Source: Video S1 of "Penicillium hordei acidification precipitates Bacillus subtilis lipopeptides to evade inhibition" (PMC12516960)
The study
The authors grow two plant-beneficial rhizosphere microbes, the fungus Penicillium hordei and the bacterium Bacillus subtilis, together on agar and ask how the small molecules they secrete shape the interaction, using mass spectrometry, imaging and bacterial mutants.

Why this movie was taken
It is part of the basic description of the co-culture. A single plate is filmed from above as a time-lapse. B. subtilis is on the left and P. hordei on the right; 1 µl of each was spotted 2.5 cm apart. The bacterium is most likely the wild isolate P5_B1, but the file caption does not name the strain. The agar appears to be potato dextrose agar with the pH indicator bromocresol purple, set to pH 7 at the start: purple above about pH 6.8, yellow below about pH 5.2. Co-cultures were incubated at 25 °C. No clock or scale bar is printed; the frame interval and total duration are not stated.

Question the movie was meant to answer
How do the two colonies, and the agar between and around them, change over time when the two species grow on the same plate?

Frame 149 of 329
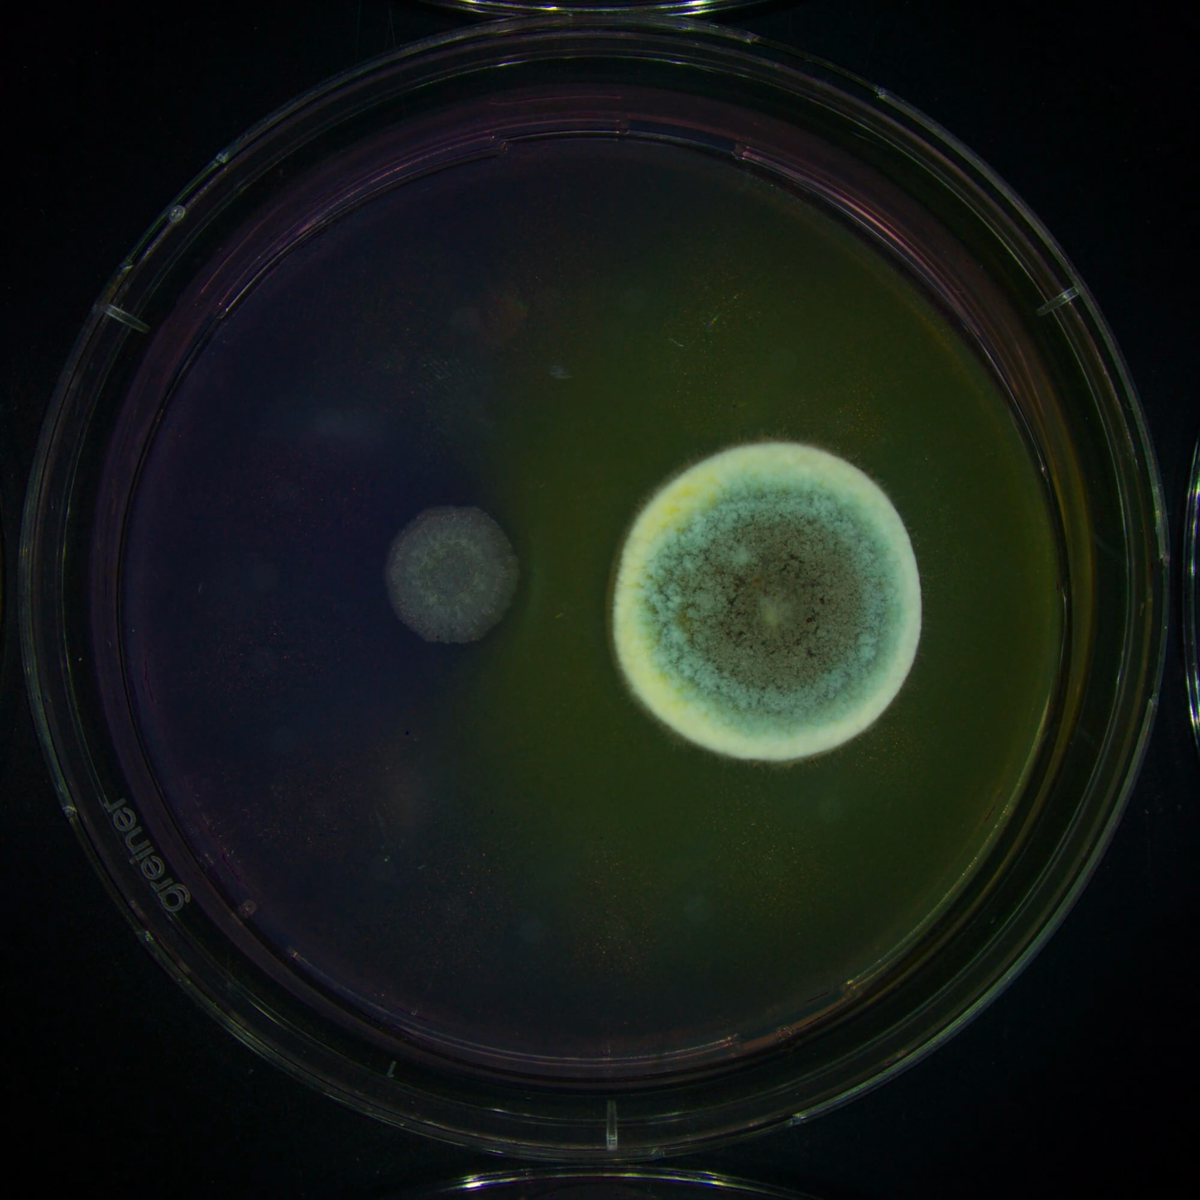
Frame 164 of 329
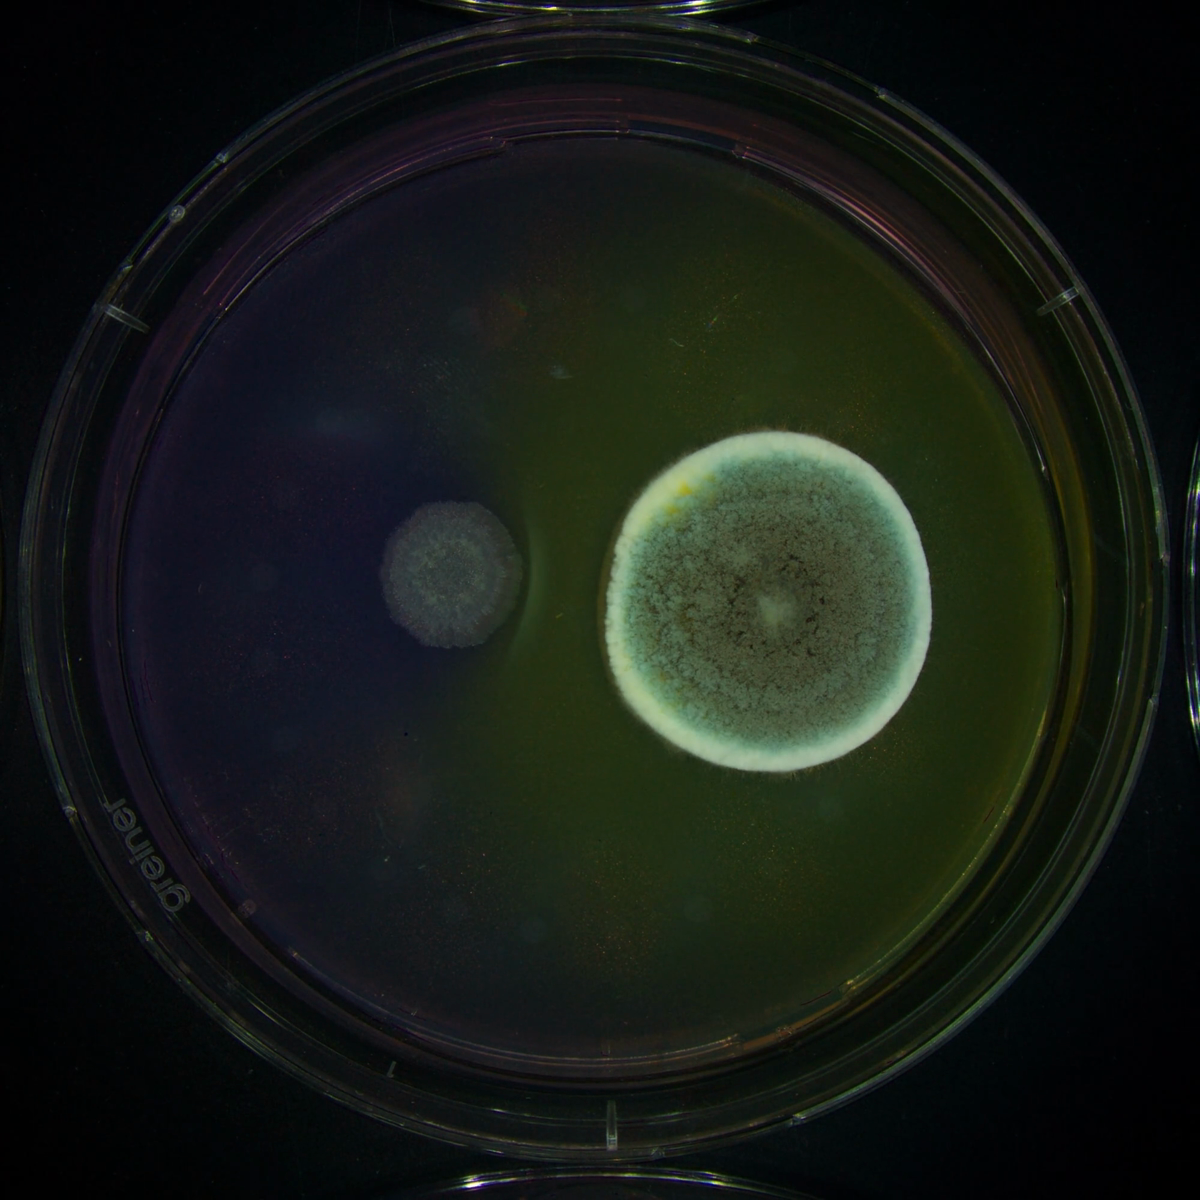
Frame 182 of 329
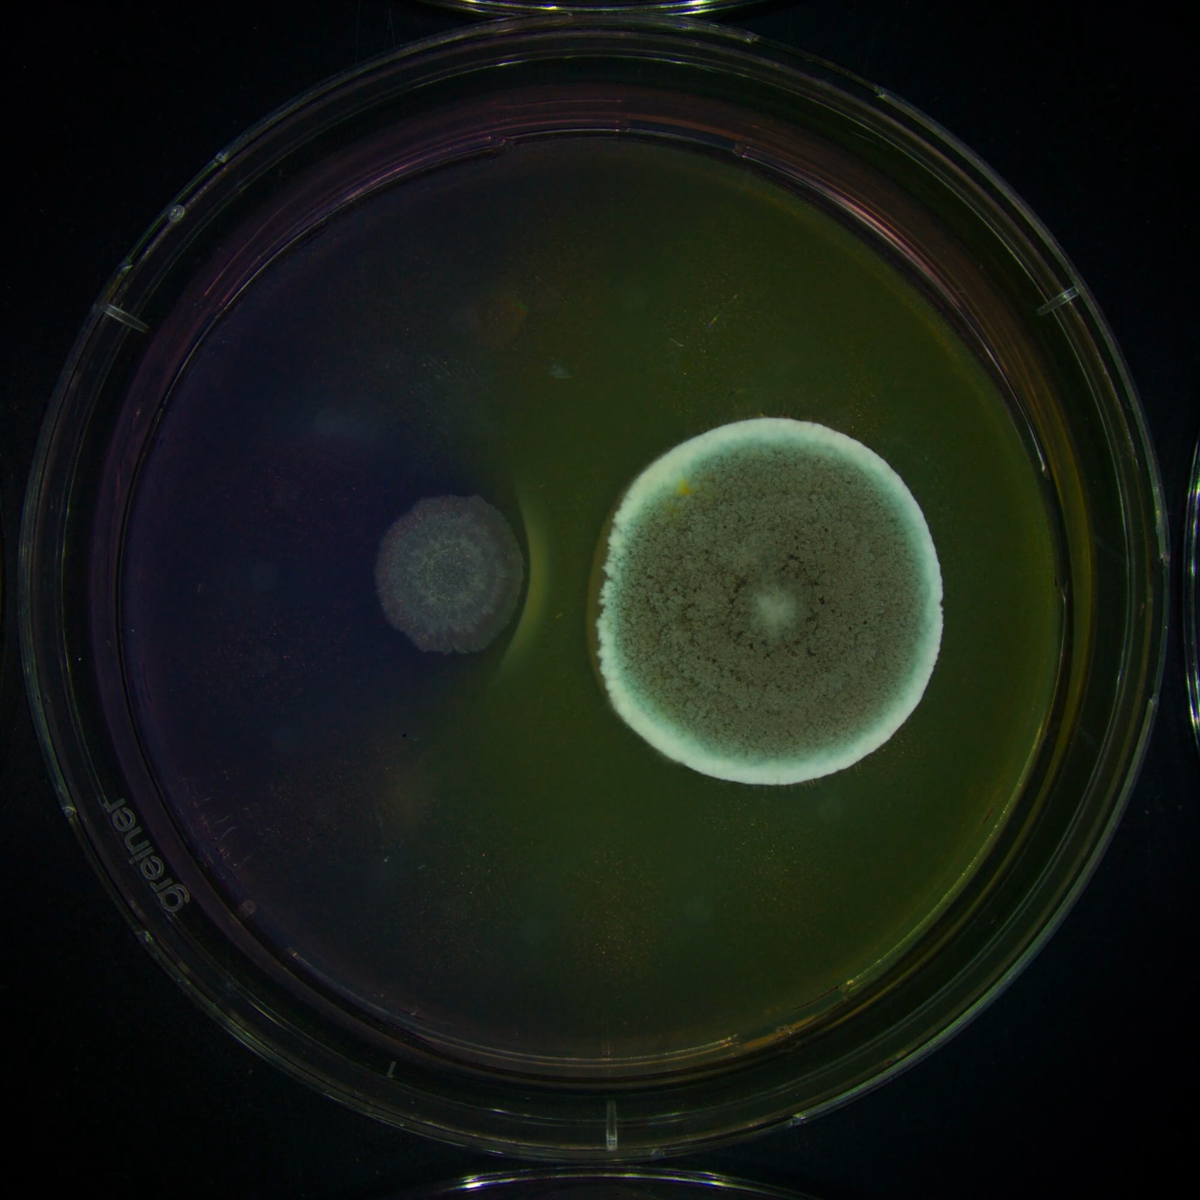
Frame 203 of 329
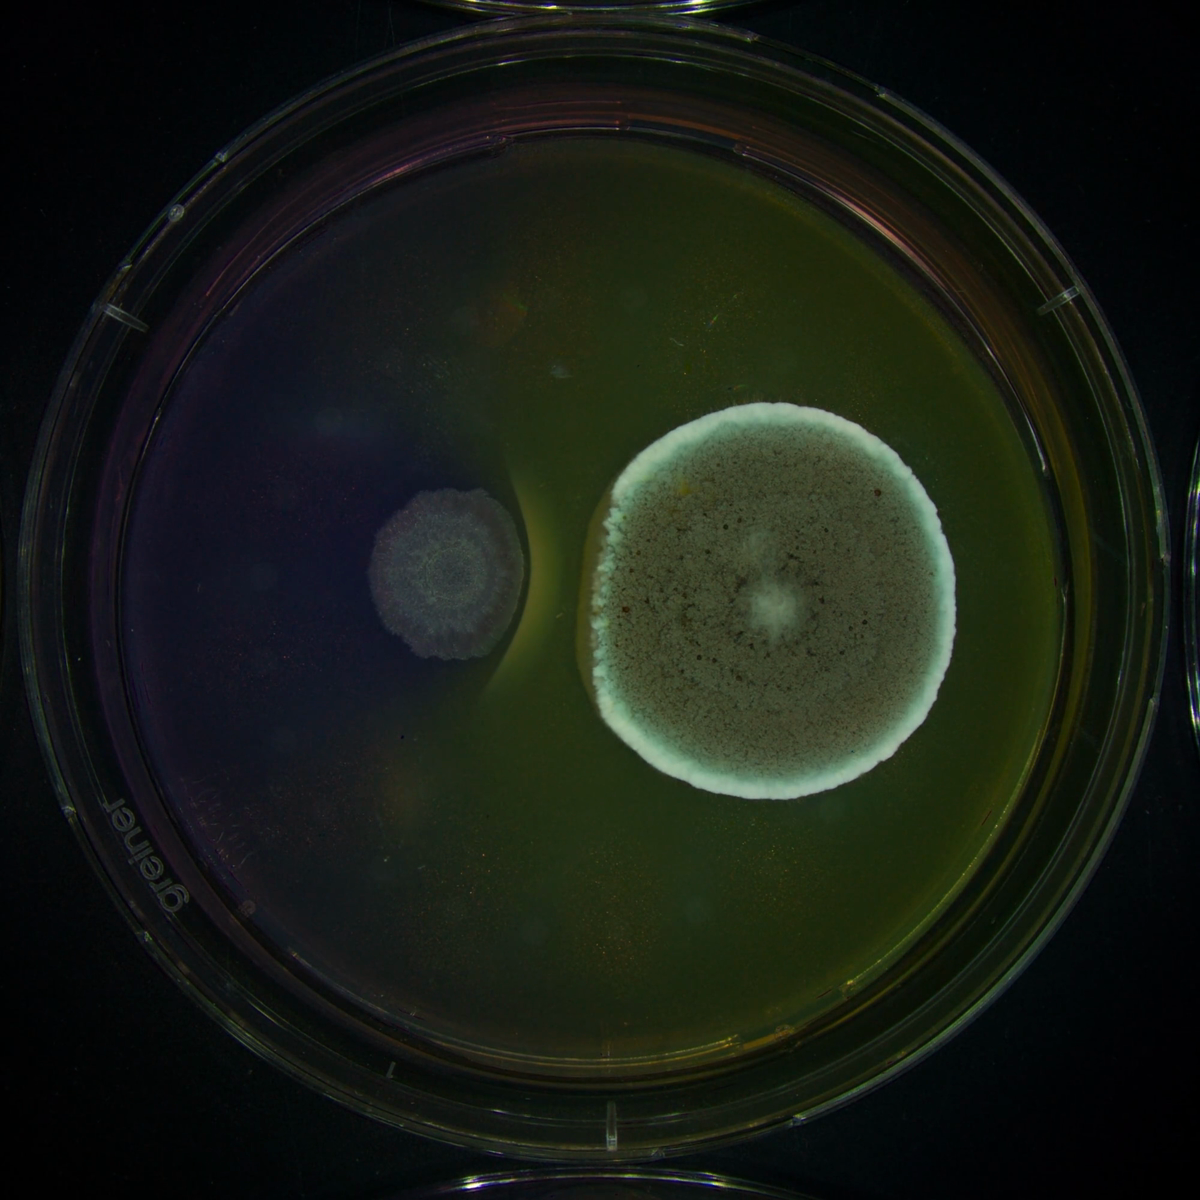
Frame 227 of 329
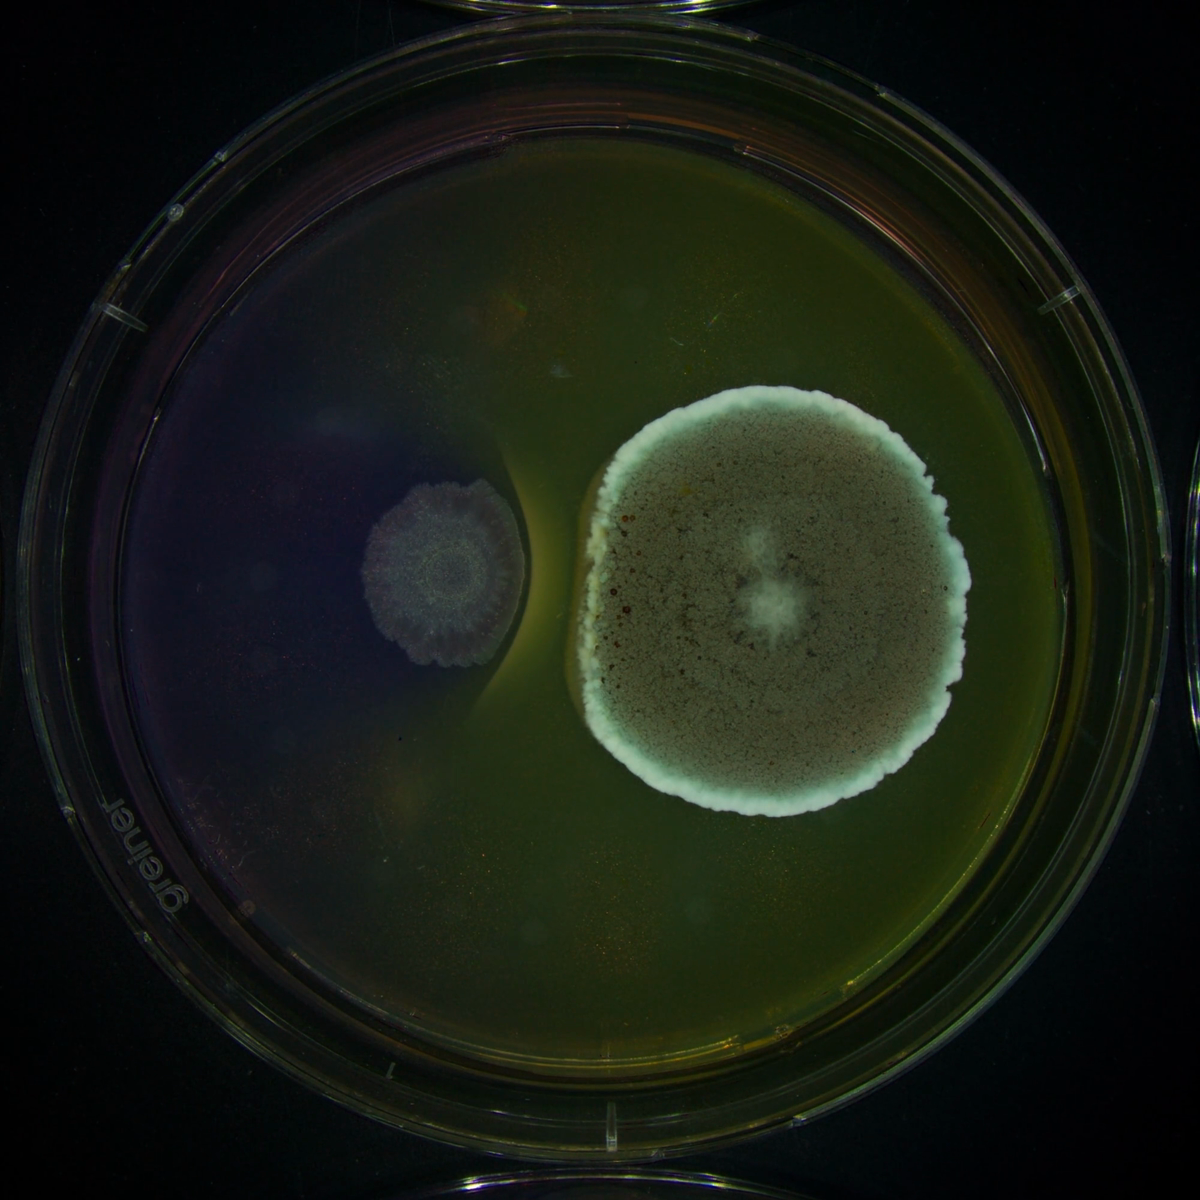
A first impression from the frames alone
A pale crescent forms at the pH boundary before contact, and its arms outgrow the bacterial colony's outline. Seen: a thin pale line appears about frames 149-160 where acidified agar meets the less acidic bacterial side. It then brightens and broadens toward the fungus, while its bacterial edge barely moves. By frames 244-329 its arms bend away from the colony outline and follow the bromocresol purple boundary. Inference: a shape that follows the chemical boundary rather than either colony fits a bacterial product that loses solubility in fungal acid. Established: surfactin carries acidic residues and is recovered from broth by acidification. The material could instead be a fungal-bacterial co-precipitate or a band of fungal pigment, and the movie cannot identify it.

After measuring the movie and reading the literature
Fungal acid precipitates a crescent of bacterial lipopeptides
Before the two colonies touch, a pale crescent forms in the acidified agar between them, and the source paper already identifies it as bacterial lipopeptides made insoluble by the fungus's acid.

The crescent is real on the one wild-type plate filmed. All 18 rows measured along it brighten beyond what their acidity explains. None of 12 acid positions away from the bacteria on the same plate does so, and none of 11 rows in the gap of the other movie. It starts opposite the colony at frames 146-148, with the fungus still about 84 pixels away, and its bacterial edge moves only about 4 pixels afterwards. It then lengthens. Onset comes later with distance from the colony (rank correlation 0.97), reaching y=725 at frame 219, beyond the colony outline.

Two measurements go against the first reader's wording or my own first reading. The arms do not sit on the purple/yellow midpoint but on its acid side, and lower down the acid contour moves on with no crescent detected. And a single acid threshold is not shown: the dye is nearly saturated 19-38 frames before onset in 16 of 18 rows, so waiting for bacterial product to accumulate fits equally well. The movie alone supports only that both acid and nearby bacteria are needed.

The cause and composition are untested in the movie, but the paper tests both and reaches the reader's explanation. The excised line contains surfactins, plipastatins and fungal acids; imaging mass spectrometry shows a surfactin arc with diverging arms. Strains lacking lipopeptides make no line, a surfactin mutant makes a weaker one, and a medium that suppresses acid abolishes it. The summary figure draws the curved line at the colour border, and the graphical abstract photographs its arms. Fungal pigment alone is therefore very unlikely. A mixed precipitate is possible, since some acidifying fungi give no line.

The other movie appears to show a lipopeptide-null strain, as the text implies; I found no video legend. Supplement images could not be displayed and a published correction could not be read.

What is left over is small. In 6 of 14 rows the acid front had stopped before the line appeared, and in 3 of 10 rows it slowed for a time in the movie without a line; the other rows did not. That hints that bacteria hold back acid without the precipitate, a behaviour related to B. subtilis restricting Aspergillus acidification, but it is weak, from one plate of each kind. The finding is the source paper's own main result and scores low.

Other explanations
1. Mixed precipitate containing fungal acid as well as lipopeptide: about 15-20% as a contribution. For: both are in the excised agar; some acidifying fungi give no line. Against: terrestric acid peaks between line and fungus and is not confined to the arc. Untested: composition of washed solid.
2. Fungal pigment alone: about 2%. For: late band is yellow, brown droplets at the fungal edge. Against: same fungus makes no line with lipopeptide-null bacteria. Pigment may tint the late band.
3. Optical, drift or indicator artefact: under 1%. Against: registered, pH-matched, 0 of 12 in clean acid agar.
4. The crescent creates the pH boundary: about 15%. Against: in central rows the acid contour was at rest by frame 140, before onset. For: outer rows were still moving then, and in S2 acid later enters the bacterial front.

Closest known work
PMC12516960 (source, opened): same crescent, identity and mechanism. Left as new: only the outward timing of onset (18 rows, one plate) and that the edge sits on the acid side of the dye midpoint.
PMC8653830 (opened, passages): white line near B. velezensis facing Pseudomonas, involving surfactin and sessilin; bacterium-bacterium lipopeptides, not fungal acid.
PMC11130161 (opened, passages): B. subtilis restricts Aspergillus niger acidification on bromocresol purple, less so in srfAC; no precipitate in the passages read.
PMC7019063, PMC3735071 (search openings only): Pseudomonas white line. PMC6520760, PMC12649944 (search openings only): acid precipitation used to purify Bacillus lipopeptides.

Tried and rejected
A script failed on an import. Strongest-gradient edge finding jumped to the colony or fungus in faint rows, so onset was re-measured at fixed positions. An automatic crescent-height mask picked up acidified agar and was discarded. The midpoint crossing was rejected as the line's location. My first draft's single acid threshold was tested at fixed times and withdrawn: the dye saturates 19-38 frames before onset in 16 of 18 rows. A late step in S2 near frame 300 is an imaging or plate shift and was not used.

